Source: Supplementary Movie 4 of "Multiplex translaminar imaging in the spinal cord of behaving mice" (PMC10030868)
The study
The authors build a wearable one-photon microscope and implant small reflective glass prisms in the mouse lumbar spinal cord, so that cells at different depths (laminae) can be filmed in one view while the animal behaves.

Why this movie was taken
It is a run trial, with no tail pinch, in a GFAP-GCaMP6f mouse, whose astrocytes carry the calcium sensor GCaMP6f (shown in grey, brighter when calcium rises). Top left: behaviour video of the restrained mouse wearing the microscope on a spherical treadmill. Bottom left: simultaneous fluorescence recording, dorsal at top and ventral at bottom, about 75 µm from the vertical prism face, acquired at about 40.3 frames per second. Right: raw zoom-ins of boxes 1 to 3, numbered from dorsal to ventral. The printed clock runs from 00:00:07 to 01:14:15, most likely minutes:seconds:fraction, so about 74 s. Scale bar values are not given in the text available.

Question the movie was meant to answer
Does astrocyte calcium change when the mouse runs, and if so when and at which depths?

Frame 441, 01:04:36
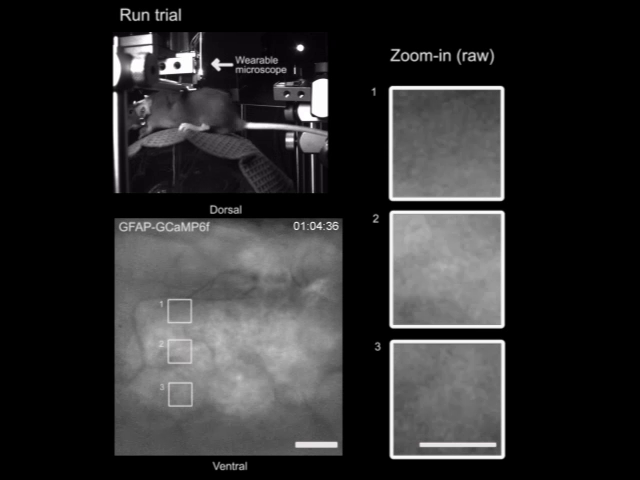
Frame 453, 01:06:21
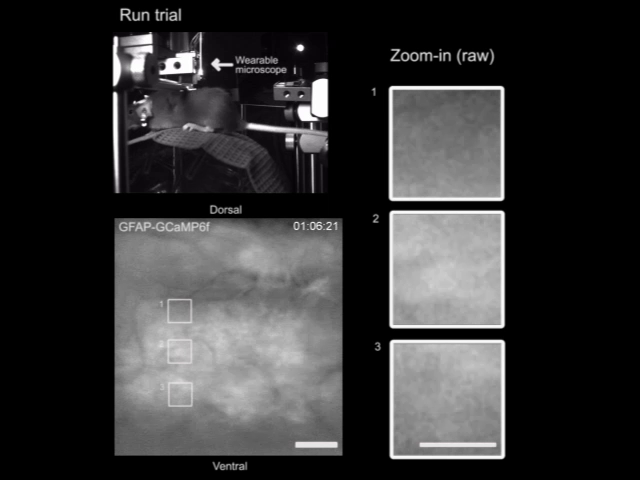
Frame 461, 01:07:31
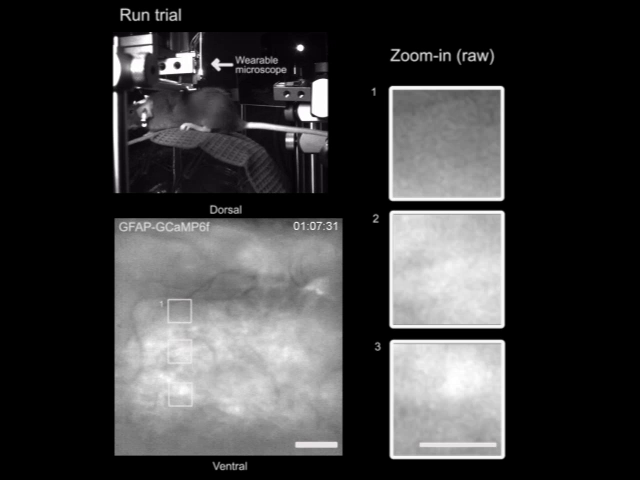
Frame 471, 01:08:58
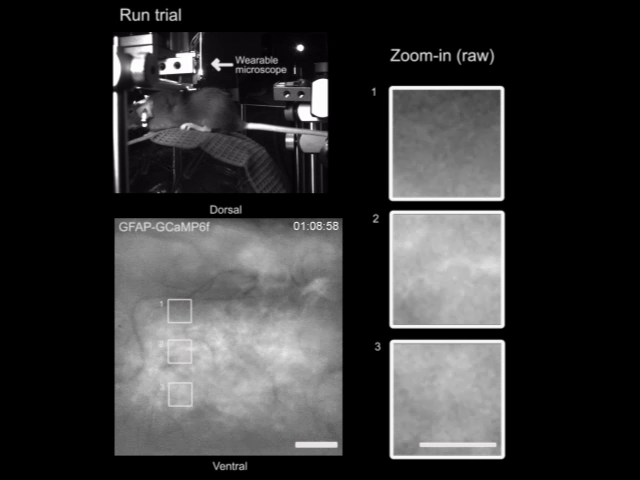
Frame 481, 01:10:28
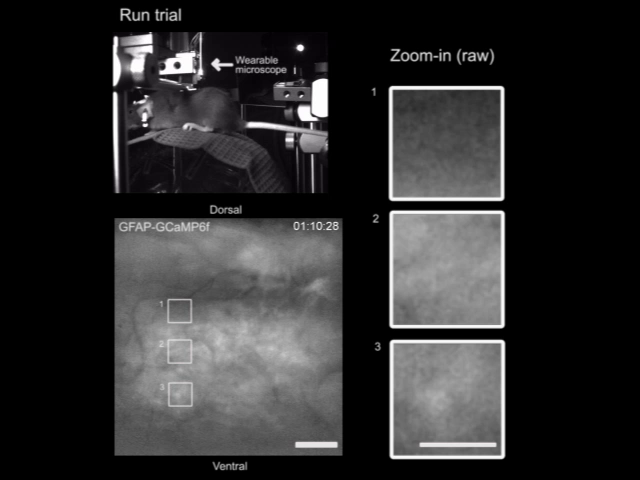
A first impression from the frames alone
A deep astrocyte territory joins late in a second phase of the third transient, while its neighbour at similar depth peaked earlier. Seen: at frame 449 the deep patch on one side of box 3 is already bright, while box 3 and the tissue on its other side are not. By frames 461 to 463 bright spots appear in box 3 and extend outside it on that other side, and by frame 471 they have largely merged into the background. Neighbouring tissue at a similar depth is therefore recruited in sequence, and the third transient has a pause and then a surge. In the first transient the deep patch was strong, but no comparable cluster appeared around box 3. Inference: groups of astrocytes may have different thresholds, so longer stepping or the added stride near 65.2 s recruits a high-threshold cluster through regenerative IP3-receptor release. Local sensory or motor circuit activity is another possible trigger. The notes describe the box 3 surge but not that the cluster reaches outside the box.

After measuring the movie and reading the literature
Deep spinal astrocyte patches light up in turn
In one run of one mouse, one deep cluster in the spinal cord reached its astrocyte-calcium peak about two seconds after a neighbouring patch, and part of that cluster had also lit late in an earlier, shorter run.

Three tests this claim needs come first. Repeated long bouts, a static marker and IP3R2 knockout cannot be run on this movie. A test of whether running bursts predict the second wave was run and failed: a filter fitted to the first two responses gives 134 at frame 462, against 162 observed. A test for a shared recruitment order between transients 1 and 3 also came out negative.

What is seen is one clear sequence. During the longest run, the whole-field calcium rise slowed almost to nothing near frame 448, then resumed and peaked near 462. After surrounding glow is subtracted, the patch right of box 3 peaked at frame 446, a spot in box 3 at 461 and a spot up-left of it at 463, a lag of 2.2-2.5 s. The late pattern is not simply a brighter early one. Small drift, a still mouse and foci changing place within the raw zoom argue against movement, but axial motion is not excluded.

The first reading needs three corrections. A focus further left had already peaked with the right patch. The surge was field-wide, and 68 local ROIs were late-only, so this cluster is one of many. And the box-3 spot had also lit late in the first, shorter bout, at frame 315. The two late maps match at r = 0.86, which 1.5% of 678 control windows also reach. Only the up-left extension was confined to the longest bout.

So the box-3 lag does not need the longest bout, which weakens the high-threshold idea. A fixed slow territory is not established either: it is late in 2 of 3 transients, untimed in the second, and in the pinch movie of the same mouse its signal is too weak to time. Outside the boxes, 3 of 117 ROIs were late in both large transients, about what chance predicts.

The simplest account is patchy, asynchronous recruitment during a global rise. What makes it come in two waves is untested.

The source paper's Fig. 4j already plots the shoulder and second peak, and Fig. 4i pools the cluster beyond box 3 without timing. The nearest separate paper opened, PMC4853475, shows shorter individual transients inside longer spinal astrocyte events. PMC11002016 links cortical astrocyte peak delay to rearing duration. What remains new is the lateral timing in one mouse.

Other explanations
1. High-threshold cluster recruited by longer stepping through IP3 receptors (first reader), about 0.12. For: the up-left part appears only in the longest bout (1 of 3); an IP3R2-dependent surge threshold exists in cortical astrocytes (PMC11649242). Against: the box-3 part was late in the shorter first bout too; the published threshold is within one cell. Needs graded running and IP3R2 knockout: cannot be run here.
2. Reproducibly slow territory at box 3, about 0.13. For: late in 2 of 3 transients, map r 0.86, reached by 1.5% of control windows. Against: transient 2 untimed, no late cluster resolved in the pinch movie, no field-wide order.
3. Local sensory or motor circuit input, about 0.1. For: second wave relatively stronger ventrally (a check ratio map). Against: no neurons recorded here; Tac1 neurons did not respond to running, other neurons untested.
4. Axial movement, scattered light or blood-volume change, about 0.05. For: one-photon, no static marker, a small bright dorsal structure also brightened late. Against: sub-pixel drift, still mouse at 455-463, foci appearing one after another inside one box.

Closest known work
PMC10030868 (opened): same recording; two-step average and pooled map. Left as new: lateral timing of patches and the late box-3 event in transient 1.
PMC4853475 (opened at passages), nearest separate paper: dorsal horn astrocyte coordinated events of 2.77 s are made of individual transients of 1.19 s. Same: shorter local events inside a longer population event. Differs: superficial, pinch; running there evoked no coordinated event; no lateral order in the passages read.
PMC11002016 (opened at passages): cortical astrocytes; noradrenaline-dependent global rises, peak delay grows with rearing duration. Differs: cortex.
PMC11649242 (opened at passages): within-cell spatial threshold needing IP3R2. Differs: scale and tissue.
Abstract only: PMC10278990 (locomotion calcium from processes to somata, cortex); PMC8108464 (descending noradrenaline drives spinal astrocyte calcium after formalin); PMC8252791 (lamina-specific spinal astrocyte properties).

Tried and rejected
- Raw half-rise maps: blurred by shared glow.
- Single gain change: rejected.
- Running filter as full account of the second wave: failed on held-out transient 3.
- Field-wide fixed order: not supported; late-in-both count at chance.
- My earlier statement that box 3 came earlier than the right patch in the pinch movie is withdrawn: position jitter shows it is untimed.
- Whole-cluster size at 1 SD: the left area merges with a large region, so not used.
- First script failed on a missing module. Bergmann glia searches found no matching locomotion paper.

